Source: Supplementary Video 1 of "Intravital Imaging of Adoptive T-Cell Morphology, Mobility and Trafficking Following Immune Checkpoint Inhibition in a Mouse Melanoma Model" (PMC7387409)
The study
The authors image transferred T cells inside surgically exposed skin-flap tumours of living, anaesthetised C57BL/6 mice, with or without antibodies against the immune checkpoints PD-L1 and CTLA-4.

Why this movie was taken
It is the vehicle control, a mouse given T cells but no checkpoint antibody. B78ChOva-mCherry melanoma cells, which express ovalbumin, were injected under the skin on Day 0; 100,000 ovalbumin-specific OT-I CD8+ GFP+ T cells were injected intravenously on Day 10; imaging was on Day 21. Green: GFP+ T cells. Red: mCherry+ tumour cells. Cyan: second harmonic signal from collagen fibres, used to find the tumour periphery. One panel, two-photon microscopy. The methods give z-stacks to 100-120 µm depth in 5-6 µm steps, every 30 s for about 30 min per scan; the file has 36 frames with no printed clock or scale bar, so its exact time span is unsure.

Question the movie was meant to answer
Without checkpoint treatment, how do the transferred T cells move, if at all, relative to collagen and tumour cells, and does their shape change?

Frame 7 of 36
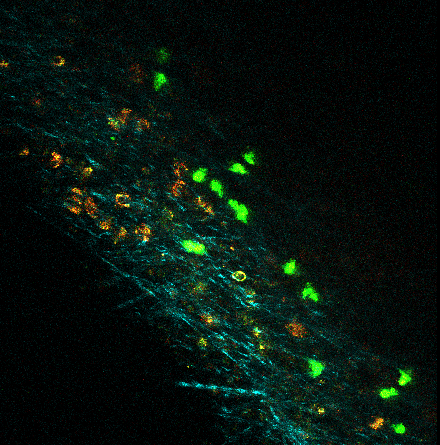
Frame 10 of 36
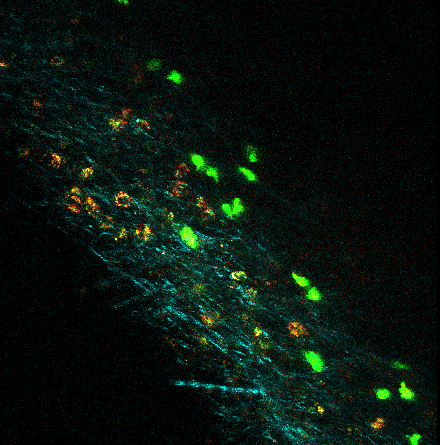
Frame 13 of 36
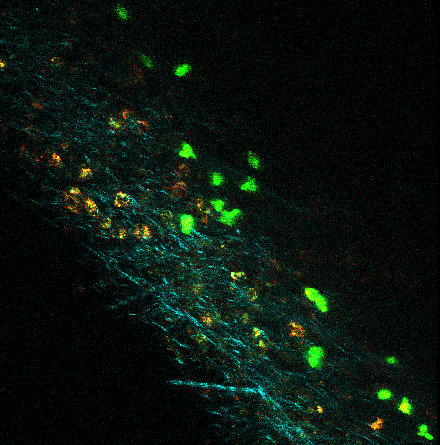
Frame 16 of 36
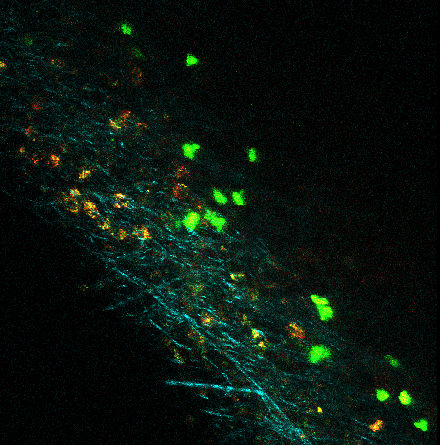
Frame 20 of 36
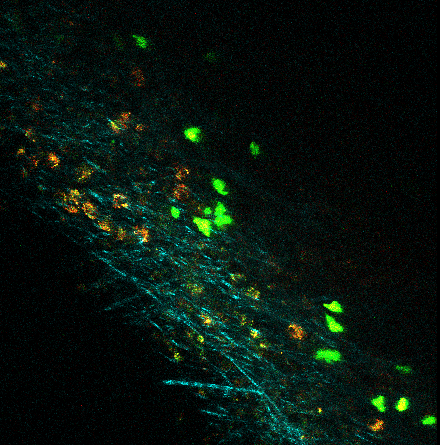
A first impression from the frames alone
One granular mCherry+ cell loses most of its signal where T cells converge, while two close neighbours keep theirs. Seen: in the early frames (1-10) this cell shows clear granules emitting in both channels. T cells crowd on and beside it in frames 13-20. When they disperse (22-28), only a faint, mostly red-channel smear remains, while two granular mCherry+ cells just up the margin stay distinct. The earlier notes saw no breakup of a touched mCherry+ cell, but this cell was never compared before and after the gathering. Known: CD8+ T cells can kill targets jointly through several short contacts, so lasting arrest is not required. Inference: local damage or clearance is possible. A slow shift in depth or simple movement of the cell out of the volume is at least as likely.

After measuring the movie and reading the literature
A tumour cell fades; so do untouched ones
One tumour cell really does lose about two thirds of its red signal while T cells crowd it, but other tumour-marked cells with no T cell near fade out, and some fade in, over the same frames, so a shift in the imaged depth explains it better than T-cell killing.

The deciding test, finding the cell in a neighbouring plane, cannot be run: the file has no z-stack. What follows concerns one target cell in one movie.

The fading is real. With GFP bleed-through removed and T cells masked, the target falls to 0.25-0.44 of its early red in frames 22-36, while neighbour A stays at 0.76-1.23 and B dips and recovers. Its granules drop from 145-200 to 63-89; the neighbours' do not. The file becomes smoother at frame 21, which softens every 'after' image but does not produce the loss.

Whether T cells caused it is untested, and the counts do not point that way. Of 20 distinct red objects, 4 lost at least half their signal. T cells came within 10 px of 4 objects and one of those, the target, faded; 3 of the other 16 faded too, one of them only a speck (Fisher p = 1.0). That has little power, and only the target had a real crowd. Two of the unapproached objects are granular rings that fade over frames 9-24 with no T cell seen near. Conversely, three granular objects fade in around frames 5-20, never with a T cell within 30 px. Cells appearing as others vanish is what a changing optical section gives, and not what killing or bleaching gives. The tissue also deforms: collagen slides left while the neighbours' region moves right and down, which rigid registration cannot undo.

Several things go against this reading. The steepest loss coincides with the crowd, granule peaks held until frame 16, and the close neighbours were spared. The fade-ins are far from the target, and collagen beside it was comparatively stable early on. The Methods describe maximum projection. An earlier automatic count leaned toward contact in this movie (4/14 against 1/14) and away in Video 2 (1/19 against 3/22), but included misidentified objects. The target's shape changed, and its mean red eased, before the crowd, though T cells had been beside it in frames 1-5.

I put a depth shift at 0.70, movement of the cell itself at 0.21, and T-cell damage at 0.06. Published work in this system shows damage with reporters, over 90% survival of single contacts, and calcium signals dozens of minutes before caspase-3 (PMC8410835; PMC7681101).

All five figures were opened. The paper reports no tumour-cell fate here; its 'Search' panel appears to show this cell at frame 1, and an undated Fig 5A still shows a matching cell and both rings together. The reader's own caution, that a depth shift is at least as likely, is upheld; killing is neither shown nor excluded.

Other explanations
(1) The cell itself moves or reshapes: a motile stromal cell or phagocyte with mCherry granules, or a tumour cell pushed by T cells. About 0.21. For: ring to streak to pieces; 10-15 px downward shift. Against: no arrival elsewhere traced; identity unmarked, so untested.
(2) Damage, killing or clearance by T cells. About 0.06. For: timing of steepest loss, pieces, spared neighbours, and the target is the only one of 20 with a true crowd. Against: 3 of 4 objects approached within 10 px keep their signal, and 3 of the 4 that fade were not approached; shape change starts before the crowd; crowding lasts about 8 frames (about 4 min if 30 s per frame, inferred) beside a lag of 1.8 ± 1.5 h in MEC-1/OVA cells (PMC8410835); no clear red gain in nearby T cells (R/G 0.15-0.28 before and after, GFP saturated, weak). Death itself is untested: no reporter.
(3) Display or measurement artefact only. About 0.03: neighbours measured identically do not fall.

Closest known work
Nearest: PMC8410835 (opened, passages): OT1 T cells and B16F10/OVA, intravital; killing by summed sublethal hits, most effective in interstitial tissue with dense T cells. Same: system, several short contacts. Differs: damage shown with nuclear and calcium reporters; over 90% of single contacts survived. PMC7681101 (opened, passages): OT-I on B16-OVA in liver, caspase-3 FRET; several T cells attack one cell, calcium influx dozens of minutes before caspase-3. Differs: T cells confined, death reported. PMC7187339 (opened, passages): motion artefacts in intravital multiphoton imaging, including axial shifts misleading interpretation. PMC7793284 (not opened, search listing): models of multi-contact killing. Left as new: nothing established; only that this particular movie contains depth-like fade-outs and fade-ins.

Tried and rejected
Earlier automatic contact counts at a 60% cut-off (main 4/14 touched, 1/14 untouched; Video 2 1/19, 3/22; Video 3 29/101, 0/2) point toward contact in the main movie and away from it in Video 2. Not used as rates: by eye several Video 2 and 3 hits were T cells, a tracking slip or sideways exit, and two main-movie hits sat at T-cell positions. A check replaces it for the main movie, restricted to brighter objects and a 50% cut-off chosen after seeing the data. A check tracks had jumps. In a check a fourth apparent fade-in (x388,y391) was T-cell signal and was dropped. Red transfer to T cells: no clear change. Frame-21 smoothing as sole cause: rejected. Bleaching: rejected. Dating the Fig 5A still: inconclusive.

